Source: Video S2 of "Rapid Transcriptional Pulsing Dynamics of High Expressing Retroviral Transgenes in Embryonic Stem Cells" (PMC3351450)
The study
The authors use the MS2 system to follow, in single living mouse embryonic stem (ES) cells, transcription of a retroviral transgene integrated as a single copy. A human EF1α promoter drives mRFP RNA carrying MS2 stem-loops. Transfected MS2-EGFP with a nuclear localisation signal binds these loops, so EGFP gives a diffuse nuclear background, and newly made transcripts gathered at the transgene appear as a brighter focal dot in the nucleus.

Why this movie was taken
It is live imaging of Clone B6, a J1 ES cell line with the provirus at one known site and 24 stem-loops, transfected with MS2-EGFP 16–18 h earlier. No drug or other treatment is described. Single panel, shown in grey; the signal is taken to be EGFP. Each frame is an extended-focus view of a deconvolved 3D stack (61 planes, 0.3 µm apart; spinning disc confocal, 63×). Frames are about 27 s apart, for about 27.5 min; the clock is printed in red. Scale bar 8 µm.

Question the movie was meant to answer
How does the EGFP signal at the transgene's transcription site behave over time in a single cell?

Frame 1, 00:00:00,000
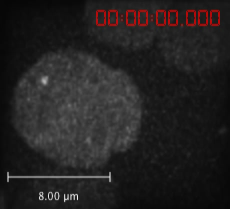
The transgene in this ES cell is being transcribed as the movie opens. RNA polymerase II, recruited by the EF1α promoter, copies the single provirus into mRFP RNA, and each transcript folds its 24 MS2 repeats into stem-loops that bind MS2-EGFP, normally as coat-protein dimers. The nuclear localisation signal keeps unbound reporter in the nucleus, which glows diffusely across about 10 µm while the surrounding cytoplasm stays dark. Neighbouring nuclei are much dimmer, probably because transient transfection gave them less reporter.

One compact focus, roughly half a micrometre across, stands well above this background and is the likely transcription site. Its brightness reports how many loop-bearing RNAs are there: it should rise with initiation and fall as transcripts are released, so it lags behind promoter activity. A focus this bright probably holds several RNAs, either still being elongated or awaiting processing and release. It lies toward one side of the nucleus, although the projection cannot show whether it touches the envelope. A fainter speck on the opposite side could be released RNA, a reporter aggregate or background texture.

One frame cannot separate steady transcription from a burst. With no drug added, the movie asks whether this locus fires continuously or switches spontaneously between active and silent periods.

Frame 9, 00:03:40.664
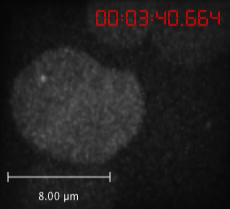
The transgene stays occupied by RNA for the whole interval, but its load of nascent transcripts appears to shrink. The MS2-EGFP focus holds up for roughly the first minute and a half, then weakens over the next two minutes, and by 3:40 it is clearly fainter though still distinct. The diffuse nucleoplasmic reporter falls much less, so bleaching or loss of free MS2-EGFP is unlikely to explain most of the drop. More probably, RNAs are being finished and released faster than new polymerases initiate. Known elongation rates of a few kilobases per minute would let a transgene of this size empty within minutes, so the pace fits a slowing promoter, but one decline does not prove it has switched off.

The locus keeps roughly its place in the nucleus, with only small shifts, as expected of tethered chromatin. The faint speck on the far side is gone by the second frame, so it was not a second stable transcription site.

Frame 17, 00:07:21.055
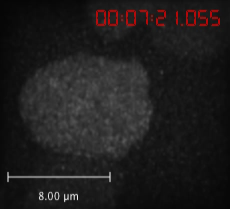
The transgene loses much of its RNA in one abrupt step, then keeps a small, spread-out load rather than emptying. The MS2-EGFP focus holds at about the 3:40 level through 4:08 and 4:35, where it is sharp and compact. By 5:03, one frame later, its signal has fallen to about half. Nucleoplasmic reporter hardly changes and other specks stay crisp, so bleaching or focus does not readily explain the drop. Several transcripts probably left together after initiation had slowed.

From 5:03 to 7:21 a weak, broad patch stays at the locus, moving with the nucleus. It is hard to pick out in single frames but recurs in the same place more strongly than nucleoplasmic texture does elsewhere. A few RNAs probably remain there, from occasional initiations or slow release, so the promoter is low rather than proven off.

At 5:03 two small specks appear mid-nucleus, about 3 µm from the locus, and are gone by 5:30. They may be released transcripts diffusing away, but could equally be noise.

The nucleus also flattens and its notch becomes shallower, probably through cell movement; nothing links this to the shutdown.

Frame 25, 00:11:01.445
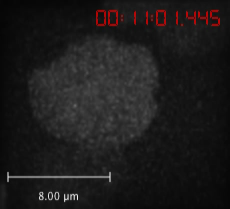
The transgene flickers briefly before dropping below detection. At 7:48 a compact MS2-EGFP focus stands out exactly where the weak patch lay at 7:21, with about as much signal as the focus held near 4:00, so this is probably the same locus carrying several RNAs. A brief re-initiation could explain it, although part of the change may be the spread-out RNA gathering into a tighter spot. In mouse ES cells polymerase II moves at 0.5–4 kb per minute, slowest near promoters (PMC4001325), so copying a loop array of roughly a kilobase would take between some tens of seconds and a few minutes; appearance within one frame is possible but fast.

The signal falls by half at 8:16, leaves only a faint trace at 8:43 and is indistinguishable from nucleoplasmic texture from 9:11. At 10:06 one small speck reappears at the expected locus position, with another about 2 µm deeper; both are gone 27 s later. The first could be an isolated transcript at the gene, but one frame cannot exclude noise. A faint speck at 11:01 lies elsewhere in the nucleus.

Diffuse reporter persists with modest dimming, so the cell could still report a strong burst. The nucleus becomes rounder and indents on the side near the earlier focus, complicating tracking of the locus.

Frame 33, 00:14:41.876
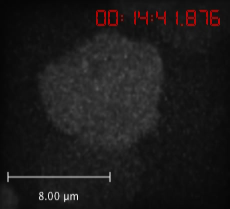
The transgene stays below detection for most of this interval, so the locus appears to have settled into an inactive period. From 11:29 to 14:14 no MS2-EGFP signal above nucleoplasmic texture can be recognised where the locus should lie. The one small speck that stands out at 14:14 is on the opposite side of the nucleus and is therefore unlikely to mark the gene; it could be a released RNA, an aggregate or noise. At 14:41 a faint, elongated patch appears on the locus side, close to the expected position. It could be the first one or two new transcripts, but a single frame does not settle that.

The nucleus still holds ample diffuse reporter, only slightly dimmer than at 11:01, so lack of MS2-EGFP is unlikely to hide a strong burst. Several minutes without a signal is long enough for transcripts begun earlier to be finished and released, which suggests that initiation is now rare. The promoter has probably moved into an inactive state, though the movie cannot show whether chromatin or factor loss is responsible.

A notch deepens around 12:24 on the side of the nucleus away from the locus, then smooths out; the shallow indentation on the locus side remains. Neither change has a visible transcriptional counterpart.

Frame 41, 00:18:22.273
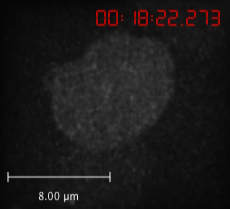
The transgene shows weak signs of renewed transcription, without yet forming a lasting bright focus. From 14:41 a faint MS2-EGFP patch recurs where the locus should lie, tightens into a small compact spot at 15:36, and is diffuse again at 16:04. Nothing is recognisable at 16:32, but another small spot stands out at 16:59 and faint signal recurs close to that place through 18:22. Each appearance is weak, yet they fall repeatedly at one position that moves with the nucleus, where comparable nucleoplasm shows no such recurrence. RNA at the gene is therefore more likely than noise or freely diffusing transcripts.

Because the locus had been undetectable for several minutes beforehand, leftover transcripts from the first active period are an unlikely source. Occasional new initiations, perhaps one to a few RNAs at a time, fit better. The promoter thus appears to be in a low-output state rather than fully off, which is compatible with the bursting described for many mammalian genes. The nucleoplasm still holds clearly visible reporter, so a burst as strong as the opening one should have shown.

The nuclear indentation near the locus deepens by 16:04, relaxes and deepens again by 18:22. This probably reflects cytoskeletal forces or cell movement, with no consistent transcriptional match.

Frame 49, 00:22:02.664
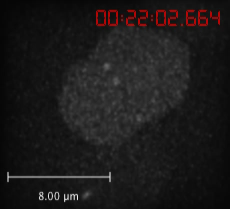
The transgene has probably returned to stronger transcription, with its first focus to last through successive frames since the opening period. At 18:49 and 19:17 only weak signal lies at the locus; by 19:44 MS2-EGFP has gathered into a compact focus about 1.2 µm inside the nuclear indentation. It stays there through 22:02, with roughly twice the signal of the preceding minutes and around 60% of the opening level relative to the nucleoplasm. Persistence beside the indentation, at the place where weak signal had been recurring, favours RNA at the gene over a freely diffusing transcript or noise. Because the nucleoplasmic reporter has not brightened, renewed initiation is the likely cause, so the low state was reversible.

A softer spot lies deeper in the nucleus. It is already visible at 19:17, just before the main focus sharpens, and is then discernible about 1.3–1.6 µm from the focus, faintest near 20:40 and clearest at 22:02. A freely diffusing RNA should not keep that offset; a retained transcript, a reporter aggregate or, if the DNA has replicated, a sister copy are possible. Continued nuclear reshaping leaves the locus assignment tentative.

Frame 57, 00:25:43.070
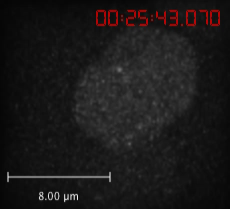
The transgene probably remains in its second active period, now about six minutes long, but with a lull inside it. The MS2-EGFP focus spreads into a weak streak at 22:30 and stays faint and elongated at 22:57 and 23:25. Even gathered over a wider area, its signal is only about half that at 22:02, so blurring alone does not readily explain the dip; RNA was probably released faster than it was replaced for about a minute and a half. The focus is recognisable again at 23:52 and recovers by 24:20. It then looks double at 24:47 and branched at 25:15, but retains most of its signal, so these shapes more likely reflect motion during the stack or deconvolution. At 25:43 it is compact.

The nucleus shifts by about 1 µm and the focus moves with it, staying beside the indentation, which strengthens its assignment to RNA held at chromatin. The companion spot also keeps pace, about 1.2 µm away at 23:52 and 24:20, before fading to a weak patch by 25:43. This weakens the free-RNA explanation further. A replicated sister copy or a retained transcript would fit, but the movie cannot distinguish them.

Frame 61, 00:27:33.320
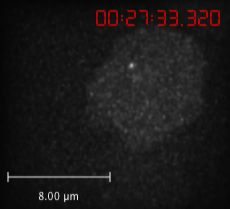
The transgene is still active as the movie ends, and its second active period, nearly eight minutes long with a lull inside it, is strengthening in the last frames. The MS2-EGFP focus is weak and spread at 26:10, compact at 26:38, elongated at 27:05, then at 27:33 nearly twice as strong as at 25:43 and about level with the opening focus relative to the nucleoplasm. Frames from 26:10 to 27:05 are rendered dimmer and smoother, but 25:43 and 27:33 match in background and grain, so more RNA has probably gathered at the gene. Nucleoplasmic reporter has not risen, which favours renewed initiation or slower transcript release over extra MS2-EGFP.

The focus moves about 1 µm with the nucleus, as chromatin-bound RNA should. The companion spot stays 1.0–1.4 µm away, rivals the focus at 26:10, is still distinct at 26:38, and is only a faint patch by 27:33. A replicated sister copy remains possible but unproven.

Overall, this untreated locus went from strong output, through weak and then undetectable output, to weak signal and a second strong period. Transcription is discontinuous, but the eleven minutes between 8:43 and 19:44 were not uniformly silent. Neither strong period is fully captured, so their durations are minimums, from one cell.

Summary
RNA polymerase II copies the single-copy transgene from its EF1α promoter, and MS2-EGFP binds the stem-loops on each transcript. The focus therefore reports RNA held at the gene, rising with initiation and falling with release. The locus was already active at 0:00, with a bright focus probably holding several RNAs. Its load declined from about 1:30, levelled off until 4:35, then halved within one frame by 5:03. A weak, broad patch remained at the locus to 7:21, sharpened into a brief focus at 7:48 and was lost by 9:11. For about five minutes the locus was undetectable, apart from one speck at 10:06. From 14:41 weak signal recurred there, with small spots at 15:36 and 16:59. By 19:44 a lasting focus had re-formed beside the nuclear indentation. It dropped by about half from 22:30 to 23:25, recovered, and at 27:33 matched the opening focus relative to the nucleoplasm. Promoter switching between high, low and inactive output probably explains this cycle. Meanwhile the nucleus reshaped and moved several micrometres.

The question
The EGFP signal at the probable transcription site is discontinuous: strong, weak, undetectable, weak, then strong again, without any described treatment. The movie answers this clearly for one cell at this detection limit. Frames from 0:00 to 4:35 show the first strong period and 19:44 to 27:33 the second; only about 9:11 to 14:14 lacks recognisable locus signal, and the weak phases emerge mainly when several frames are considered together. Diffuse reporter fell by about 30% over the movie and did not rise when the focus returned, so reporter supply or bleaching cannot explain the cycle. The movie answers only partly what sets the timing. Both strong periods are cut off by the recording, one or two RNAs could be missed, and following the site through the gap assumes smooth movement with the nucleus.

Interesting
1. A companion spot, visible from 19:17, kept 1.0–1.6 µm from the returning focus, moving with the nucleus and sometimes rivalling it (26:10). It could be a replicated sister copy firing independently, or a retained transcript. Another clone in the same study shows paired foci up to about 1 µm apart, so doublets do occur in this system, though usually closer. Confidence is low to moderate. Labelling the locus DNA together with an S-phase marker would test this.

2. The low state is leaky. Weak signal recurred at the locus from 5:03 to 7:21 and from 14:41 to 19:17, more consistently than elsewhere in the nucleus. Rare initiations fit best for the later phase, because an undetectable interval separates it from the first active period; slow release could contribute to the earlier one. Confidence is moderate for RNA at the locus and low for its number. Faster imaging with single-RNA calibration, compared with a loop-free control, would help.

3. The nucleus repeatedly indented, and the returning focus sat beside one indentation. Deepening and relaxing had no consistent transcriptional counterpart, so mechanical control is speculative; cell movement probably causes the reshaping. Imaging the lamina and locus DNA in many cells, with mild actomyosin inhibition, could test whether shape and bursting are linked.

